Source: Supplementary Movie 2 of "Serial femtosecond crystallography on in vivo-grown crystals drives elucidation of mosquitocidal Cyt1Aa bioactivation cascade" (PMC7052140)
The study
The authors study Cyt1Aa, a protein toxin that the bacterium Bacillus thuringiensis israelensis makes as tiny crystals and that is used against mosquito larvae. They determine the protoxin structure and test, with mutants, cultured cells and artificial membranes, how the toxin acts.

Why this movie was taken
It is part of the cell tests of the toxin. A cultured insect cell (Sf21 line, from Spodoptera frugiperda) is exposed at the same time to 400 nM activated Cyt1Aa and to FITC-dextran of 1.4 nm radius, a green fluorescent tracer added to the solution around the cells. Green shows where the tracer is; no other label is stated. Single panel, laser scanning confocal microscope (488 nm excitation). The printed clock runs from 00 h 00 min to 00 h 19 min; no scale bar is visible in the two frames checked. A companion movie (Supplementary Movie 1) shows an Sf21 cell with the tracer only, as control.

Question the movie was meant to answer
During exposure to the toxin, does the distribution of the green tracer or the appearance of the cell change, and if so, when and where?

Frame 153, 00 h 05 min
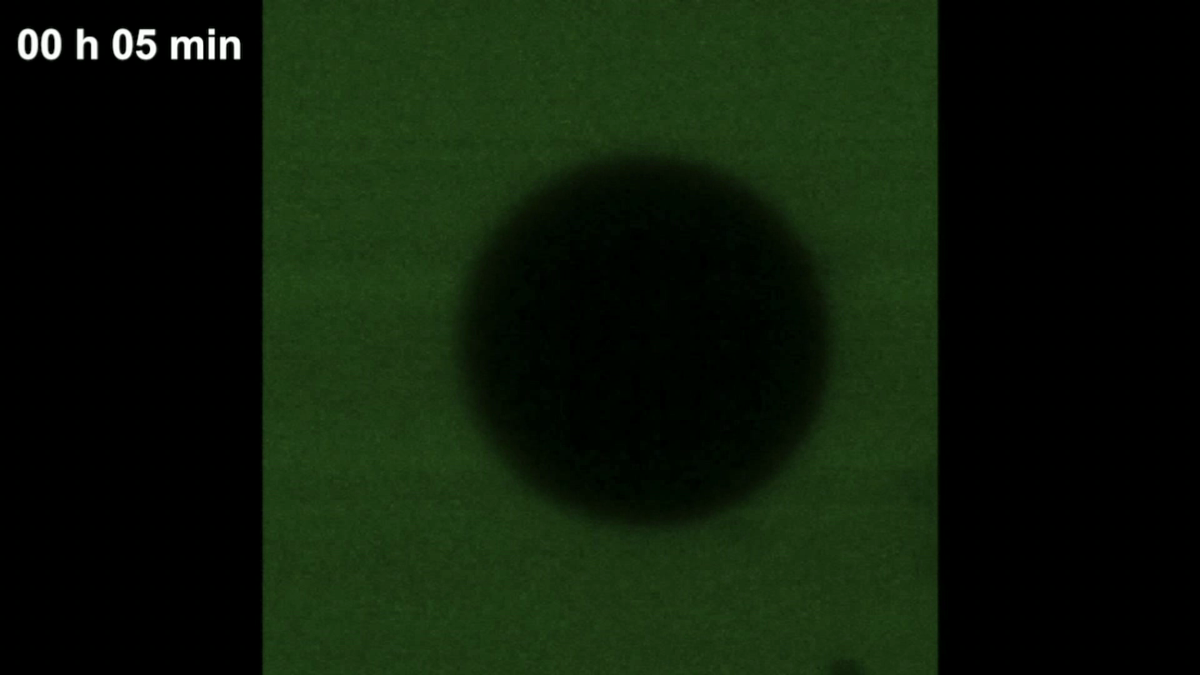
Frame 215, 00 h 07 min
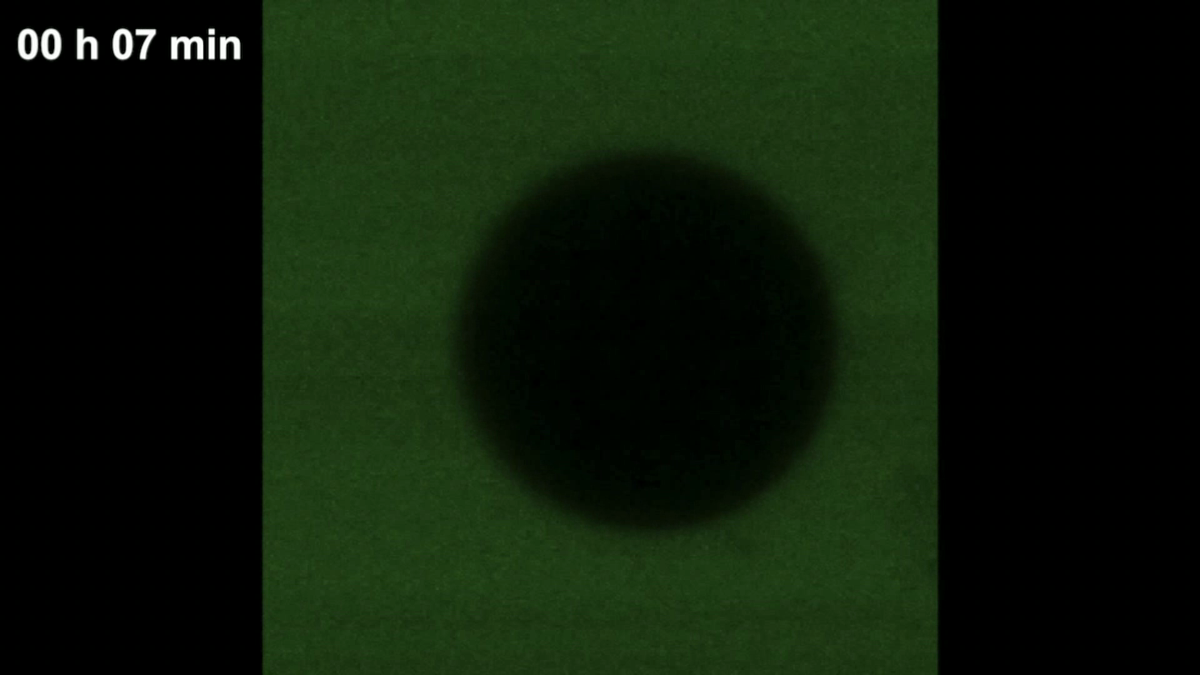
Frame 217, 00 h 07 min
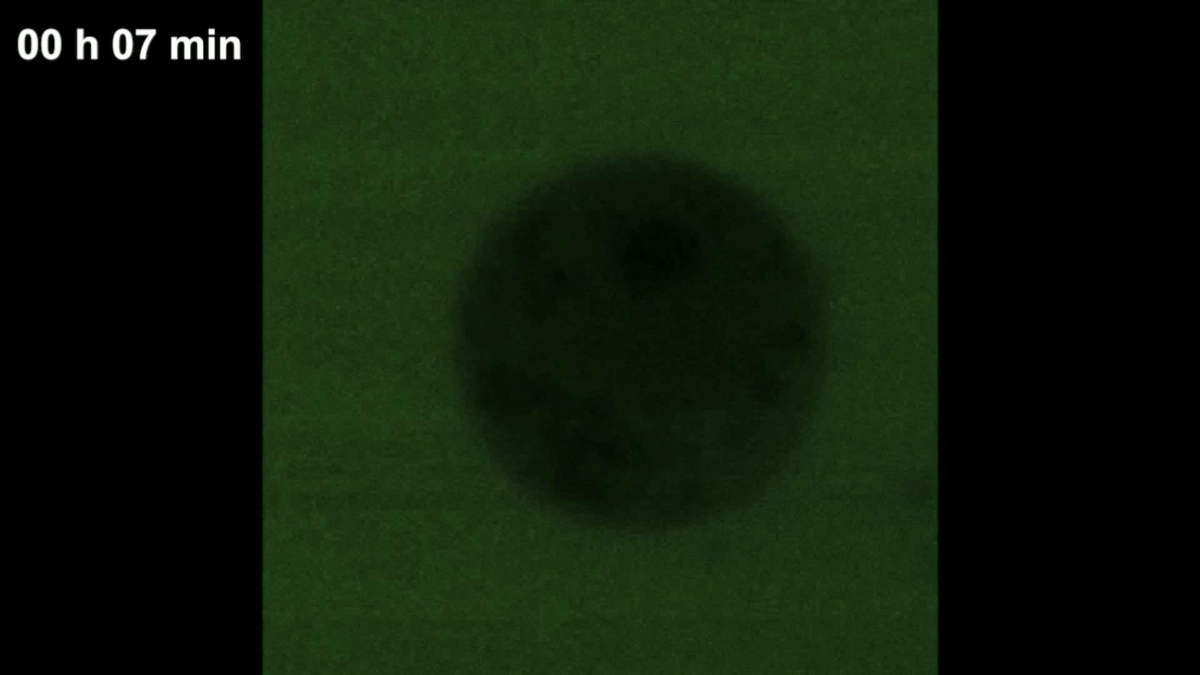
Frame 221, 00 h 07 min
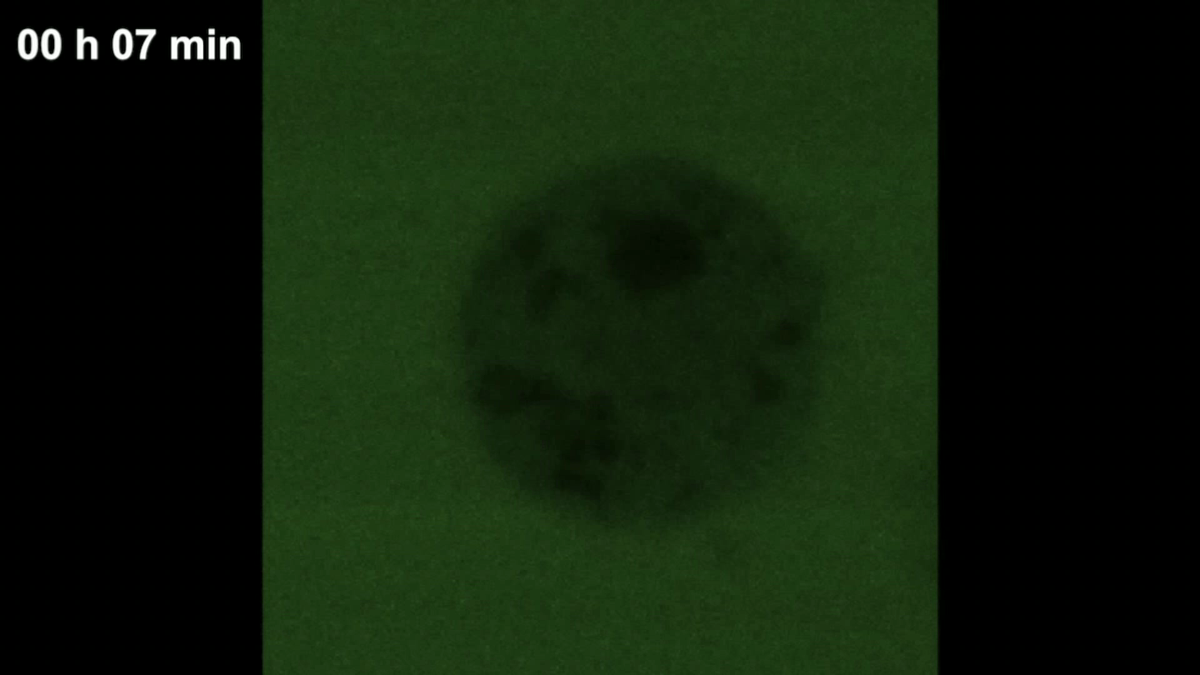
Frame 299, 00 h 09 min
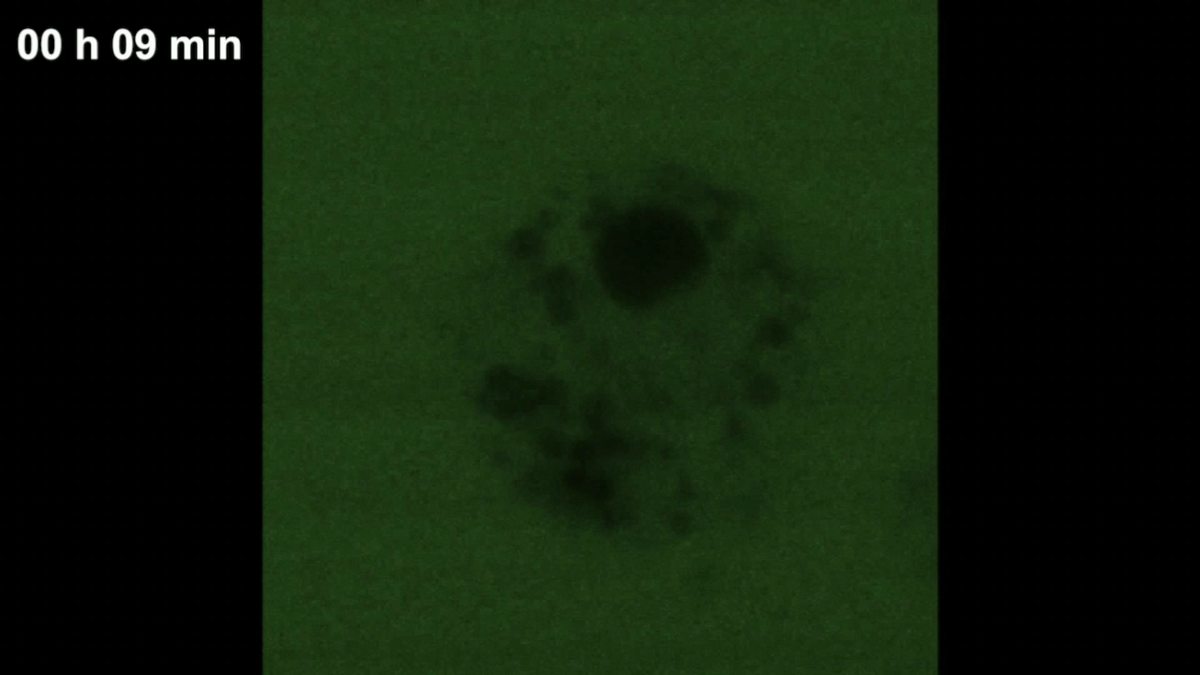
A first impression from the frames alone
All-or-none breach: seven tracer-tight minutes, then about half-filling between neighbouring scans. Frames: the cell interior is as tracer-free at frame 215 as at the start. At frame 217 FITC-dextran is present across nearly all the cytosol at roughly half the medium level, with no earlier rim, patch or slow rise. Knowledge: independent pores added one at a time would normally give a gradually accelerating signal, and a polymer of 1.4 nm radius equilibrates across a cell in seconds once inside. Inference: the switch suggests a cooperative threshold in Cyt1Aa assembly, or rupture of a membrane already weakened by toxin, rather than steady accumulation of dextran-sized pores. Companion tracer-only cells stay sealed for the same period, so the toxin is probably needed. One cell cannot show whether the lag is characteristic or random.

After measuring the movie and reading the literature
Sudden dye entry probably hides a recording gap
In the one toxin-treated insect cell filmed, dye seems to fill the cell between two neighbouring images, but the jump falls where one 100-image recording should end and the next begin, so part of the filling was probably never filmed.

What could not be tested comes first: there is one Sf21 toxin movie with one cell, and no time stamps. The pause proposed here is inferred.

The pixel observation is right. The cell excludes dextran until frame 216 (cytosol/medium 0.10, including background) and at frame 217 reads 0.446 throughout, with no rim or patch beforehand. It then fills exponentially to about 0.79 over several scans, and its edge retracts slightly. Tracer-only Sf21 cells stay dark for 19 min although they visibly swell, so toxin is probably required and swelling alone is not sufficient.

What is doubtful is that this happened between consecutive scans. The Methods describe stacks of 100 scans, each saved before the next began. After removing duplicated video frames, 99 scans precede frame 217, so the jump lies within one scan of the expected stack boundary. Supplementary Fig. 13a shows this cell dark at 7 min and in a state resembling frames 217-221 at 10 min, while the movie clock reads 7 min. The exponential, run backwards, begins before the last dark scan.

The NIH toxin movie gives partial support. At frame 299, 2 of 4 cells measured brighten clearly in the same frame, one of them already part-filled; a third is within noise, the fourth is already full. Simultaneous steps in separate cells suggest a pause, though light spilling between neighbours is not excluded. In the same movie 2 of 4 cells fill gradually over about four minutes, one of the first reader's refuting conditions, at least for that cell type.

Evidence against a pause: no step at scan 200 of this movie or at scans 100 and 200 of the Sf21 control; at frame 151 of the NIH movie only 1 of 4 cells rises; and the figure's 17 min NIH panel resembles a later movie time. I therefore put the pause at about 70% and a truly abrupt breach at 25-30%.

The printed clock (over 4 s per scan) disagrees with the stated 1.2 s^-1, and the figure labels this cell 40 nM where the movie says 400 nM, so rise time and dose are both insecure. The paper already proposes cooperative hole formation on other evidence; this movie cannot test it. The result is a caution: the jump should not be used as kinetic evidence without the original time stamps.

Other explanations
1. Genuinely abrupt breach within one scan interval (about 25-30%). For: flat baseline, uniform interior, slight shrinkage afterwards, no visible discontinuity at other expected stack ends. Against: stack position, the figure's times, missing time in the fit. A high early permeability that then falls would mimic missing time.

2. Cooperative Cyt1Aa assembly threshold as the cause of the lag (untested; compatible with either timing). The paper argues for it from AFM and electrical recordings. Two of 4 NIH cells (E 0.27 to 0.63, S 0.23 to 0.69, over about 4 min) fill gradually, against all-or-none as a rule, at least in that cell type.

3. Osmotic swelling to rupture of a toxin-weakened membrane (untested; about 20% as contributor, not exclusive). For: radius rises about 5% before and falls about 3% after. Against: tracer-only Sf21 cells swell by eye and stay sealed, so swelling alone is insufficient.

4. Focus, laser or display change (<3%). Medium is 57.9 before and 55.1 after, a small drop opposite in sign to the interior rise; the exterior field does not shift by eye.

5. Slow small leak before breach (weak): +0.007 at the core could be swelling, focus or codec.

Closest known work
- PMC7052140 (source, opened): nearest. Same cell, dextran entry and cooperative model; no dextran kinetics found; stacks stated only in Methods.
- PMC5064453 (opened at passages): Cyt2Aa2 releases calcein from vesicles with a sigmoidal dose dependence, detectable from protein/lipid 0.009 and saturating at 0.143. Same: threshold-like Cyt permeabilisation. Differs: Cyt2Aa2, bulk vesicles, 1 h end point.
- PMC8720079 (opened at passages): GSDME-dependent dextran influx, described as gradual. Same: dextran entry through a pore-forming protein in cells. Differs: other protein, flow cytometry over hours.
- PMC6294780 and PMC12415194: search listing only, not opened.
Left as new: no biology; only the caution that this jump coincides with an expected stack boundary.

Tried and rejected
- First mask picked the black border instead of the cell; numbers discarded.
- Slow pre-rise: only +0.007 at the core, not interpretable.
- Rim-to-centre or raster gradient in frame 217: nearly flat; bottom rows somewhat brighter (0.62 versus 0.51-0.56 of plateau), not interpreted.
- Gap length from Movie 4 slopes: 41-104 s for changing cells, meaningless where slopes were near zero; not used.
- Steps in the NIH control (Movie 3, z up to 19) occur without toxin or filling; their cause was not examined.
- Scan numbers in Movies 3 and 4 cannot be counted, since every second frame was decoded.
- Control-cell area tracking merged neighbours; swelling of controls is by eye.
- First cross-movie step analysis ran out of memory after Movie 2; rerun in a check.
- The 15 min panel of Supplementary Fig. 13a was withdrawn as timing evidence: it could match more than one part of the movie.

